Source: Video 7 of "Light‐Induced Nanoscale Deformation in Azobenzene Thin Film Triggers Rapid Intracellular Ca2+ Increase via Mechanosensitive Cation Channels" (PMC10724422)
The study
The authors grow MDCK II dog kidney epithelial cells on a fibronectin-coated, light-responsive azobenzene film (DR1-glass). Scanning a 488 nm laser over chosen areas makes the film move on the nanometre scale under the cells, and the authors test which molecules the cells use to sense this.

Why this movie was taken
It belongs to a set in which one candidate component is disturbed before several thin rectangles of film are stimulated. Which treatment is shown is unsure: the supplement lists Video 7 as DECMA1 (5 µg/ml, an E-cadherin-blocking antibody), the main text cites Video 7 for Piezo1 knockout cells, and the file order could suggest thapsigargin (1 µM, empties internal calcium stores). Cells express the calcium sensor jRCaMP1b, shown in grey (brighter when cytosolic calcium is higher). Single confocal view, 1.23 s per frame, clock 0 to 159.90 s. By the methods, the film is stimulated after 10 baseline frames (about 12 s). Scale bar 20 µm.

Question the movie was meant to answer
Does cytosolic calcium change after the film is stimulated under these conditions, and if so when, in which cells and for how long?

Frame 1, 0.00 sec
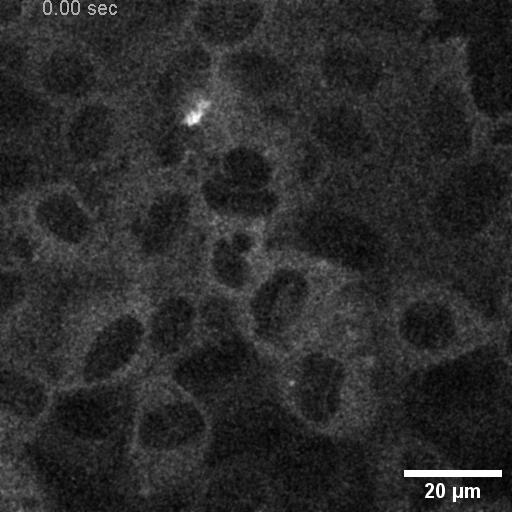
These MDCK II cells form a packed kidney epithelial sheet, joined to one another by E-cadherin junctions and anchored through integrins to fibronectin on the azobenzene film. In resting epithelial cells generally, pumps keep cytosolic calcium near 100 nM, far below the levels outside the cell and in the endoplasmic reticulum. Calcium can therefore rise within seconds if membrane channels such as stretch-gated Piezo1 open, or if the stores release it through IP3 receptors. Cells can pass such a signal on through gap junctions or released ATP. The experiment will move the film under a few strips of the sheet and ask whether cells still raise calcium with one candidate component disturbed: E-cadherin adhesion, Piezo1 or the internal stores. Which one is uncertain here.

Now, before stimulation, the sheet appears to be at rest: jRCaMP1b is dim throughout the cytoplasm, and no whole cell stands out as flashing. The nuclei are dark ovals because they hold little sensor. Some cells are modestly brighter than their neighbours, but with a single-wavelength sensor this probably reflects uneven expression as much as calcium. The one intense, compact patch fills only a few micrometres, so it is more likely aggregated sensor or a cell fragment than a calcium signal; later frames can test whether it changes.

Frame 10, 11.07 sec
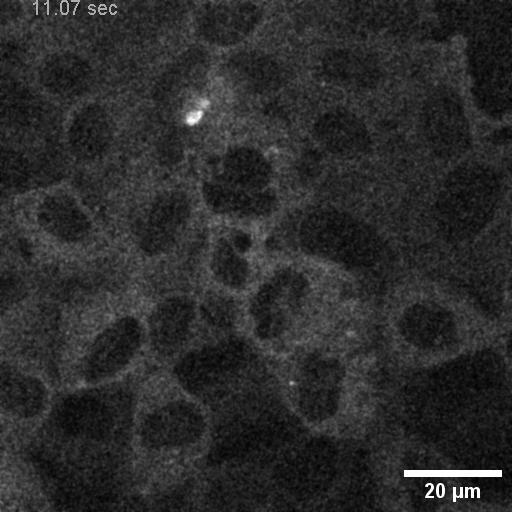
The sheet stays mostly at rest through the baseline, but the upper central cell fires one small calcium event of its own. From about 3.7 to 8.6 s jRCaMP1b rises in a patch some 10 µm across on that cell's upper side, peaks about a third above its starting level at 6.15 s, and is back by 9.84 s. The rise weakens toward the rest of the cell and no neighbour follows, so it looks like a brief opening of a few channels in membrane or store rather than a wave. MDCK sheets elsewhere show calcium transients that are not synchronised between neighbours (PMC13244296), so spontaneous activity is expected before the film is moved.

In other cells the signal varies by only a few per cent, so entry, leak and removal are probably balanced. The cells that began brighter are still brighter, which fits uneven sensor expression. The compact patch stays intense and in place, supporting aggregated sensor or a cell fragment. None of this identifies the treatment. By the stated timing, film stimulation should come next.

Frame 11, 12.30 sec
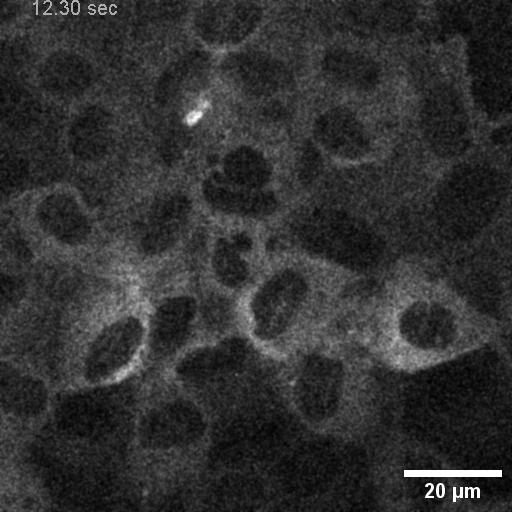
Calcium now rises in at least five separate cells at the time the film should have just been stimulated. In one 1.23 s step jRCaMP1b climbs around the nucleus of the right cell (more than doubling on its left side), in the left cell above its nucleus (by about 70%), in the upper right cell (by about half) and along the rim of a dim cell lying between the left and middle cells. The middle cell rises only along its left and lower margin, by 65 to 80%, while its centre has barely changed, so its calcium starts at an edge. Near-simultaneous onset in cells that do not touch fits each sensing the moving film better than one wave passing between neighbours. The strips are not marked, so I cannot tell which cells lie on them.

Membrane channels or internal stores could supply this calcium, and an edge start fits either. The sheet keeps its position and cells in the far corners keep their brightness, so focus does not explain the rise. jRCaMP1b is reported not to photoswitch in blue light (PMC4846379), so a direct laser effect on the sensor is unlikely.

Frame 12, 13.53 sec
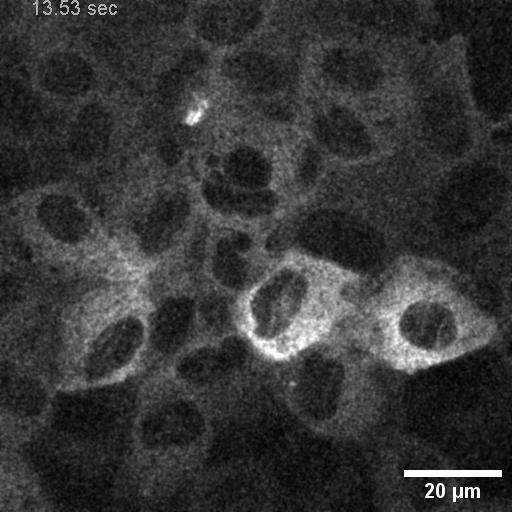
Calcium now fills the middle and right cells and spreads into more of the sheet, about one to two seconds after the stated start of stimulation. In this step jRCaMP1b in the middle cell goes from a bright margin to more than twice its resting level throughout the cytoplasm, and the right cell also doubles. The left cell keeps rising to about 85% above rest, so its response is real though weaker, and the upper right cell holds nearly 50% above rest.

New cells join next to the first ones. Cytoplasm just above the left cell rises by about 70%, the upper central cell begins on the side facing the upper right cell, and the cell below the pair and its neighbour start a faint rise. This order, outward from the first responders, suggests that the signal is passed on by gap junctions or released ATP, although slower direct responses to the film remain possible. Cells in the far upper left and along the lower edge stay at rest.

Whatever the treatment, it has not abolished calcium rises, though without marked strips their link to film movement rests on timing.

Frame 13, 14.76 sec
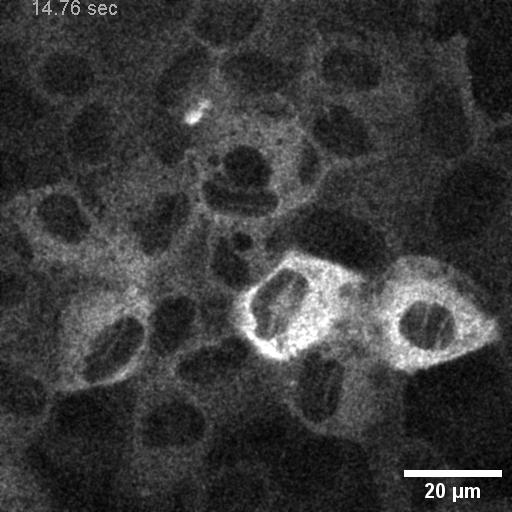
Calcium is close to its peak in the middle and right cells, and the response keeps spreading to neighbours. Both cells now stand about 180% above their own resting level. The middle cell looks brighter mainly because it held more sensor signal before stimulation; relative to rest the two responses are equal. The right cell's rise has just reached its far tip, so calcium crossed that cell from its left side in two or three sampling intervals.

The upper central cell climbs to about 70% above rest on the side facing the upper right cell, while its far side lags. The cell below the pair rises by about 30%, and the cell up and left of the left cell now joins faintly. The left and upper right cells, which started first, are already falling. A front that reaches farther cells later fits relay through gap junctions or ATP, but directly stimulated cells with different delays could look similar.

Fine streaks in several nuclei stand out more as the cytoplasm brightens. They are probably folds of the nuclear envelope filled with cytoplasm and sensor, so they mark the same calcium rise rather than a change in nuclear shape.

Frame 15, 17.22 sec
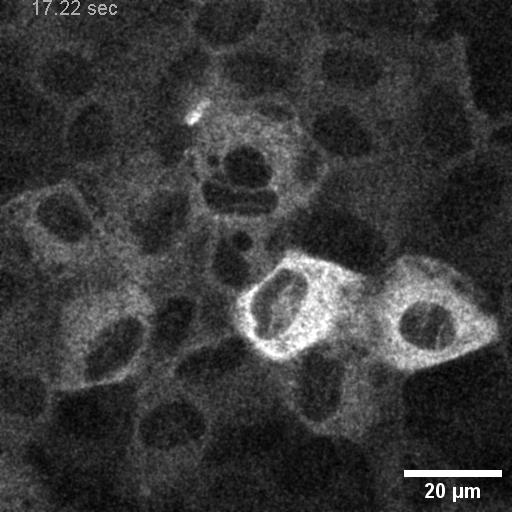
Calcium peaked in the middle and right cells at about 16 s, roughly 4 s after the stated start of stimulation, and has just begun to fall. Both reached about 190 to 200% above rest and are now near 185 to 190%. A few per cent of the middle cell's signal touched the top of the display range, so its true peak may be slightly higher.

The spread also reached its limit at about 16 s, when roughly a third of the view was above rest. Calcium finished crossing the upper central cell from the side facing the upper right cell, covering about 17 µm in 1.5 s, or roughly 10 to 15 µm/s, which is a plausible speed for a calcium wave regenerated inside a cell. The cell below the pair peaked about 40% above rest and the cell up and left of the left cell about 30%. These weaker rises are already shrinking, faster than those in the pair.

Cells at the far upper left, the lower edge and the lower right never responded. Signal therefore spread about one cell beyond the first responders and then died out. The source of calcium and the treatment remain undetermined.

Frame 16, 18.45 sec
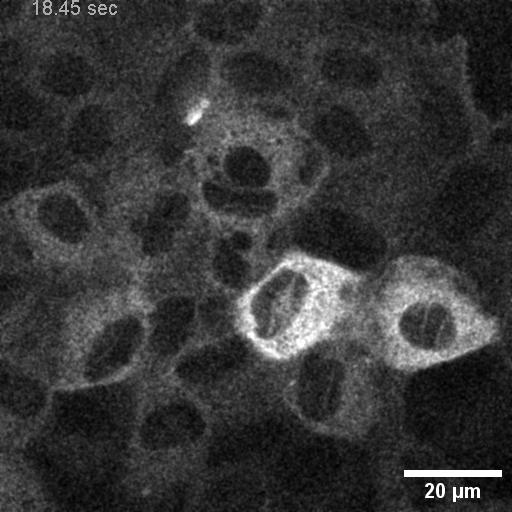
Calcium is now falling in every responding cell, about 6 s after the stated start of stimulation. The middle cell has dropped to about 180% above rest from a peak near 200%, and the right cell to about 170% from 193%, so pumps have begun to outpace calcium delivery. The weaker responders are further along: the left cell is down to about 40% above rest, less than half its peak, and the upper central cell to about the same.

The dimming is graded by cell while non-responding cells keep their brightness, so it is recovery and not a focus change. Streaks stay visible inside the nuclei of both strong responders, as expected if sensor-filled envelope folds still hold raised calcium.

No new cell joins, so the spread has stopped. Whether the quicker recovery of weak responders reflects a smaller calcium load or a shorter trigger is not clear. The calcium source remains open.

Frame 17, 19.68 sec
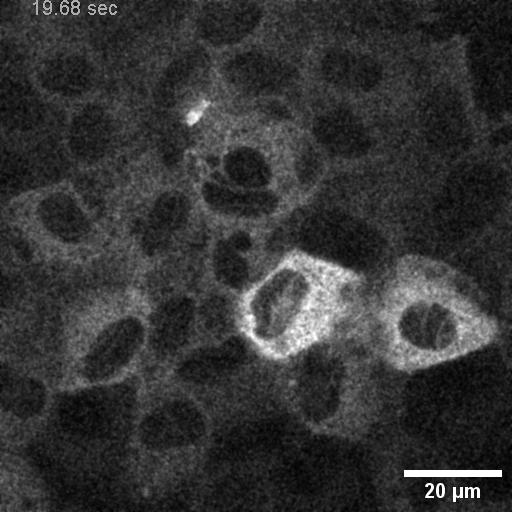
Recovery is under way in the whole group of responding cells, about 7 s after the stated start of stimulation. jRCaMP1b in the middle and right cells has fallen to about 160% above rest, a steady loss since the peak at about 16 s. The left cell is near 30% above rest, the upper central cell near 35%, and the upper right cell near 15%. Cells that never responded have not dimmed, so this is calcium being cleared rather than a loss of focus.

Pumps that export calcium or return it to stores are probably now removing more than channels deliver. The middle and right cells lose signal in parallel although one is brighter, which fits similar clearance in both.

The area with raised calcium is shrinking back toward the pair, so there is no second front. The calcium source and the treatment remain open.

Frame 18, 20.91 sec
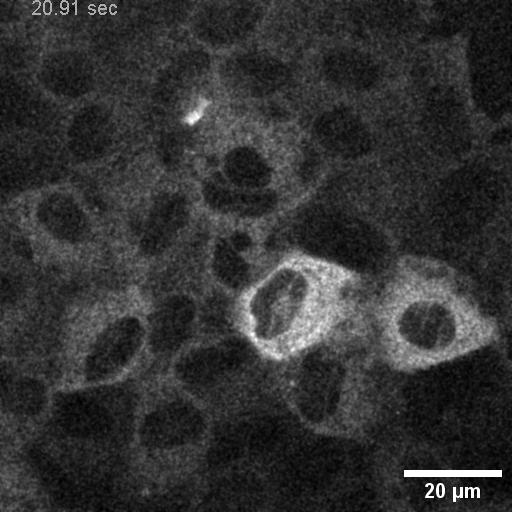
Calcium continues to fall in all responding cells, about 8 to 9 s after the stated start of stimulation. The middle and right cells are down to about 140 and 134% above rest, each having lost nearly a third of its peak. The two fall side by side, so the middle cell's larger drop in brightness reflects its larger sensor signal and not faster pumping. Removal into the stores and out of the cell now clearly exceeds calcium delivery.

The left and upper central cells are only about 25% above rest and the upper right cell has almost recovered. Weak responses are therefore shorter than strong ones, as expected if a smaller load of calcium entered or was released.

Cells that stayed dark throughout keep their level, so focus contributes little. No new cell joins. The calcium source and treatment remain open.

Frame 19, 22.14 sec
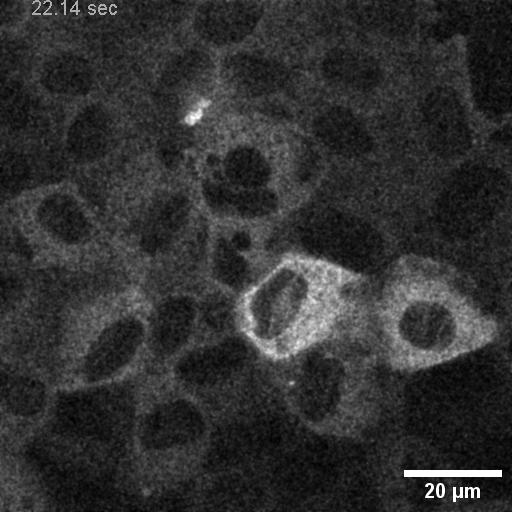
Calcium keeps falling in both strong responders, about 10 s after the stated start of stimulation. jRCaMP1b is now about 120% above rest in the middle cell and 110% in the right cell, a little over half of each peak. The loss has been smooth since the peak at about 16 s, so pumps returning calcium to the stores or exporting it are outpacing delivery.

Both cells remain well above baseline. The fall is much slower than the rise, which took only a few seconds, so calcium delivery may be tapering rather than stopping abruptly, although slow calcium release from the sensor would also stretch the decline.

The left, upper central and lower cells are only about 15 to 20% above rest. Raised calcium is therefore contracting to the pair as its neighbours finish their own small responses, and no new cell rises.

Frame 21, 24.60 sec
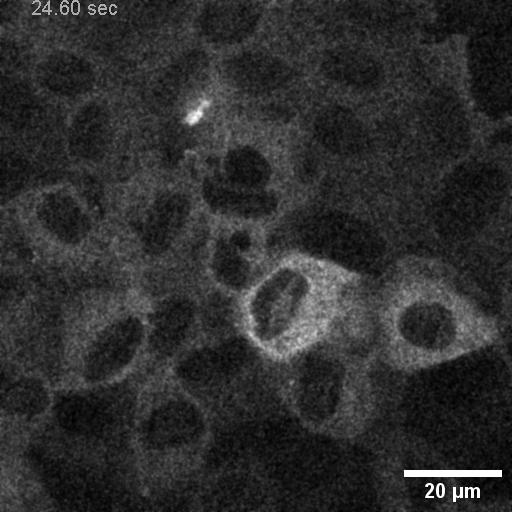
Calcium in both strong responders has fallen below half of its peak, about 12 s after the stated start of stimulation. jRCaMP1b is about 86% above rest in the middle cell and 77% in the right cell, so half the rise was cleared within roughly 7 to 9 s of the peak. Pumps that export calcium or return it to the stores are outpacing a shrinking supply. Both cells decline together despite different brightness, which fits a shared, brief trigger, although the sensor's own kinetics could also give them similar decay.

The left, upper central and lower cells are within about 10% of rest, completing small calcium responses of their own that lasted roughly 10 s. Their half-decay, about 4 to 6 s, is shorter than the pair's. Non-responding cells have hardly dimmed, so bleaching adds little at this stage.

No cell rises as the pair declines, so there is no delayed second front.

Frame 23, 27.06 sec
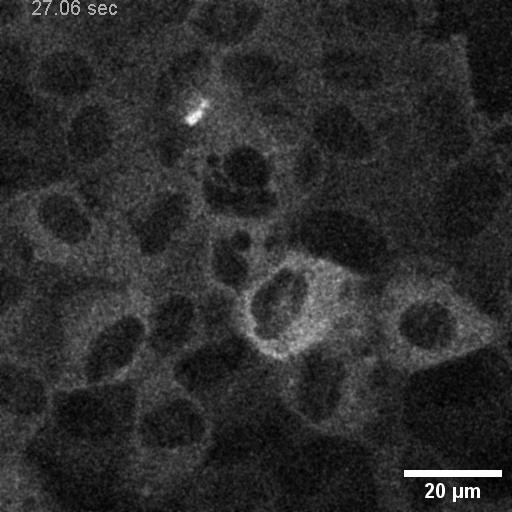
Only the middle and right cells still hold clearly raised calcium, about 15 s after the stated start of stimulation; their weaker neighbours have recovered. jRCaMP1b is about 64% above rest in the middle cell and 45% in the right cell. The left cell is within about 7% of rest, and the upper central cell and the cell below the pair are back at it. All these responses are thus transients rather than a lasting shift to a new level.

The right cell looks only modestly brighter than its surroundings because its sensor signal was lower from the start. Its peak relative to rest matched the middle cell's, and its decay is only slightly quicker.

The steady decline, without rebound, fits pumps clearing calcium after entry or release has largely subsided. Neither cell shows a second rise. Recovery alone cannot distinguish membrane entry from store release.

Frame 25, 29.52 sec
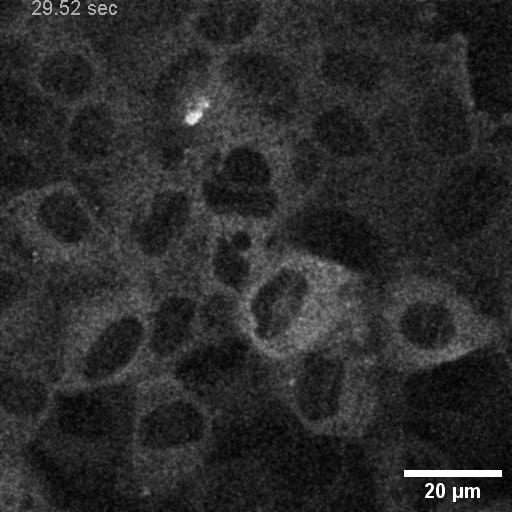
Calcium continues to fall in both remaining responders, about 17 s after the stated start of stimulation. jRCaMP1b is about 40% above rest in the middle cell and 35% in the right cell. The middle cell's lower rim loses its extra brightness and its cytoplasm becomes more even, so calcium there no longer differs from the rest of the cell. That rim was among the first places to rise, so it may be a preferred site of entry or release that has now closed, or simply a thicker part of the cell.

The right cell loses less in this step than in the one before, as expected when pumps work on a shrinking excess. Both cells took only a few seconds to rise, so recovery is clearly the slower phase, although sensor kinetics may stretch it.

The cell below the pair stays at rest after its earlier small response, within about 2% of its starting level, so it shows no second rise. No other cell joins.

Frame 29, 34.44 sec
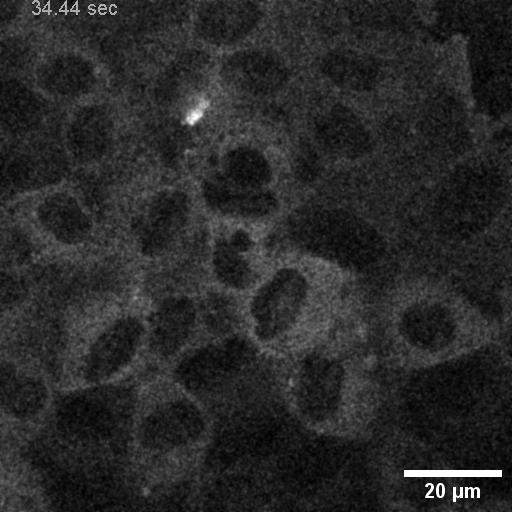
The right cell has returned to its resting calcium level, about 22 s after the stated start of stimulation, and the middle cell has nearly done so. jRCaMP1b is within 2% of rest in the right cell and about 15% above it in the middle cell, which has lost more than nine tenths of its rise. The middle cell fades evenly through the cytoplasm. It remains the brightest cell in this part of the sheet partly because it was among the brightest before stimulation.

Pumps are probably removing the last excess with little fresh entry or release, which gives this slow tail after a rise of a few seconds. Non-responding cells have dimmed by about 5%, so slight bleaching or drift now adds to the apparent loss.

The left, upper central and lower cells stay at rest after their smaller responses, and neither strong responder shows a second rise.

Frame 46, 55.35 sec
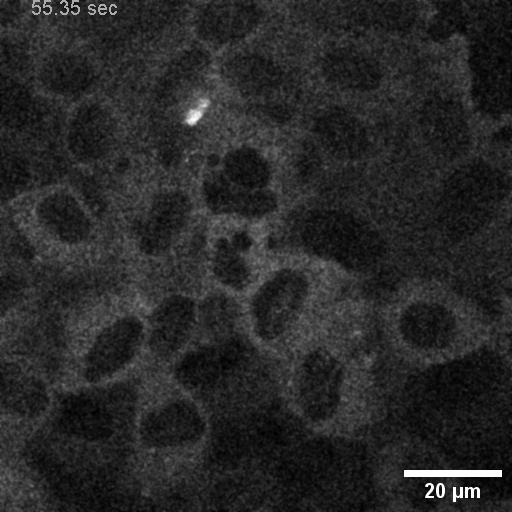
Calcium in the middle cell is back at its resting level, about 43 s after the stated start of stimulation, and most of that return was complete by about 40 s on the clock. Its jRCaMP1b now equals its value before stimulation, so its remaining brightness over the dim cell above it reflects more sensor rather than leftover calcium. The right cell, already at rest by 34 s, stays there. A slowing tail like this is expected as pumps clear a shrinking excess.

The stimulated response is therefore one transient per cell, strong in the pair and weak in about eight cells around them, without oscillation so far. Away from that group, a cell cut by the edge of the view at lower left makes a small independent rise of about 20% at 36.9 s that fades over some 5 s. Its timing and isolation suggest spontaneous activity rather than a late relay.

None of this separates the possible treatments, because calcium entry and store release could each give a single pulse.

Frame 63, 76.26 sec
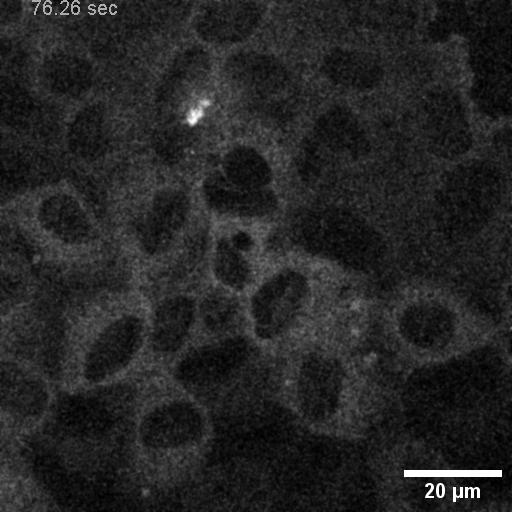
The sheet is at rest about 64 s after the stated start of stimulation, with no second response in the cells that fired. jRCaMP1b in the middle and right cells slips by only about 5%, and cells that never responded lose as much or more, partly in one small step shared by the whole view near 60 s. That loss is bleaching or a change in illumination, not calcium. Entry, leak and removal are probably balanced again, and the middle cell's brightness reflects sensor expression. Apart from a brief local flicker in a cell at the left edge of the view at about 56.6 s, no cell rises. Fine bright spots near the pair stay small and do not spread, so they are probably clumped sensor.

In the upper central cell, the sensor-free bodies, probably the nucleus pressed by vacuoles, keep the arrangement of a rounder body above a broad one that they had at the start, and a small dark spot beside them fades. Slow vacuole movement or focus drift could explain this; no calcium rise accompanies it.

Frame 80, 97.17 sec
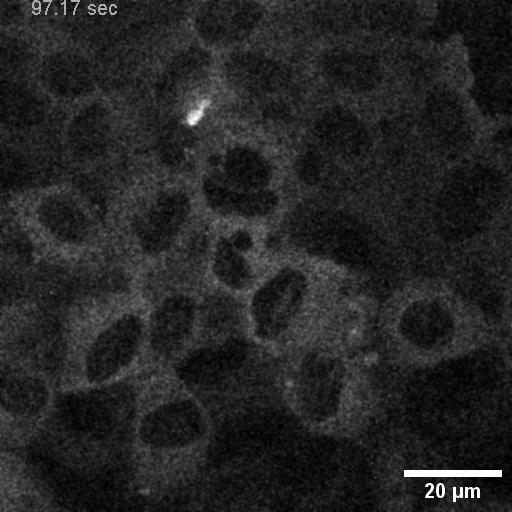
The sheet stays at rest about 85 s after the stated start of stimulation, with no second calcium response and no late relay. jRCaMP1b is essentially unchanged in the middle and right responding cells, and the small differences elsewhere come and go within the flicker between frames. Calcium entry, leak and removal are therefore probably balanced again. The middle cell's steady remaining brightness supports uneven sensor expression over leftover calcium. One pulse without repetition suggests that whatever triggered it did not keep driving the cells, but does not reveal the calcium source or the treatment.

In the upper central cell, the rounder body above a broad one persists, while the small dark spot beside them is visible again. The spot's fading at 76.26 s was therefore probably a focus effect rather than vacuole loss. Other nuclear outlines also vary without any calcium rise, which fits continuing small focus shifts.

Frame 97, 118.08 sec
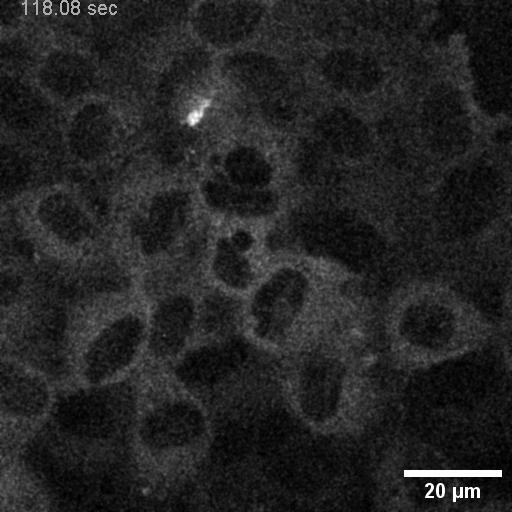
Two cells that responded earlier make small, local calcium flickers during this interval, while the sheet as a whole stays at rest about 106 s after the stated start of stimulation. At about 103 s jRCaMP1b jumps by about a quarter at the left end of the dim cell between the left and middle cells, in a patch some 5 µm wide, then spreads weakly around its nucleus and is gone by 107 s. From about 112 s the right cell's lower edge rises by up to 30% and is still slightly raised now; the opposite side of that cell does not change, so this is a local event and not a focus shift.

Both flickers begin at a cell margin that also rose at the start of the main response. They could be short openings of membrane channels or small releases from stores. In other cell types, Piezo1 opens in such flickers where cells pull on adhesions, though some persist without Piezo1 and come from stores (PMC6685976), so they do not name the treatment. No neighbour follows either one, and the middle cell holds level. No cell repeats its whole-cell pulse.

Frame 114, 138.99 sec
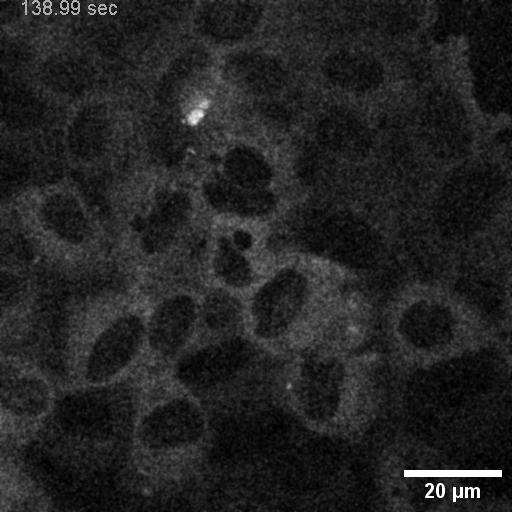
The middle cell now shows a small local calcium flicker, while no cell repeats its whole-cell pulse by about 127 s after the stated start of stimulation. At about 120.5 s jRCaMP1b rises by nearly 30% in a strip some 8 µm long on the middle cell's lower rim and fades within about 4 s. This is the same margin that rose first after stimulation, which suggests a place rich in channels, adhesions or nearby stores. The right cell's lower edge returns to rest by about 120 s, ending its own flicker.

Neither event fills its cell or reaches a neighbour, so these calcium sources stay local when few channels open. The film stimulus probably gave a stronger or wider trigger, if it caused the main response at all.

A tiny bright spot beside the nucleus of the cell below the pair has been present since the first frame and is now much fainter. It stays compact while the surrounding cytoplasm stays dim, so it is more likely clumped sensor that is bleaching or drifting from the focal plane than a local calcium release. The calcium source and the treatment remain open.

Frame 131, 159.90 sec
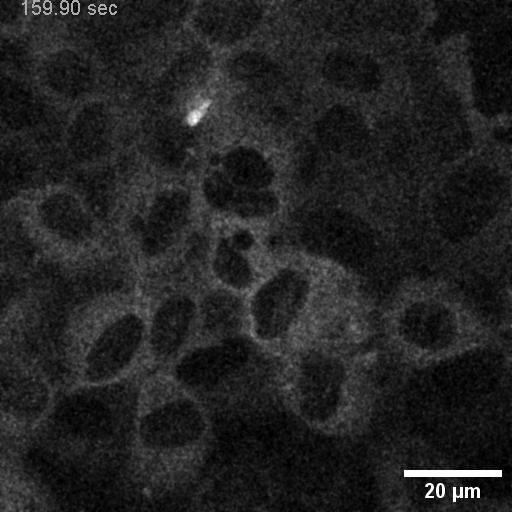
The sheet ends the movie without a second whole-cell response, about 148 s after the stated start of stimulation, but small local flickers continue. The right cell's tip brightens by about 40% for two frames near 152.5 s, and the middle cell's lower rim is rising again, by nearly 20%, from 157 s to the end. Neither spreads to a neighbour. The upper central cell's broad dark body is split by a thin paler strand, as it was earlier, so its changes were probably shifting focus or vacuole position.

Overall, calcium rose first in about five separate cells, spread to about ten within 4 s, peaked near 190 to 200% above rest in two and far lower in the others, and cleared within about 10 s in weak responders and 20 to 25 s in strong ones. In the paper's movie listed as normal conditions, responding areas still kept about four fifths of their rise 20 s after peak, so the response here is much briefer. Emptied stores would favour membrane entry with export, since thapsigargin blocks store refilling; Piezo1 loss would require another source; blocked E-cadherin would leave both routes possible. One movie per condition cannot settle the cause.

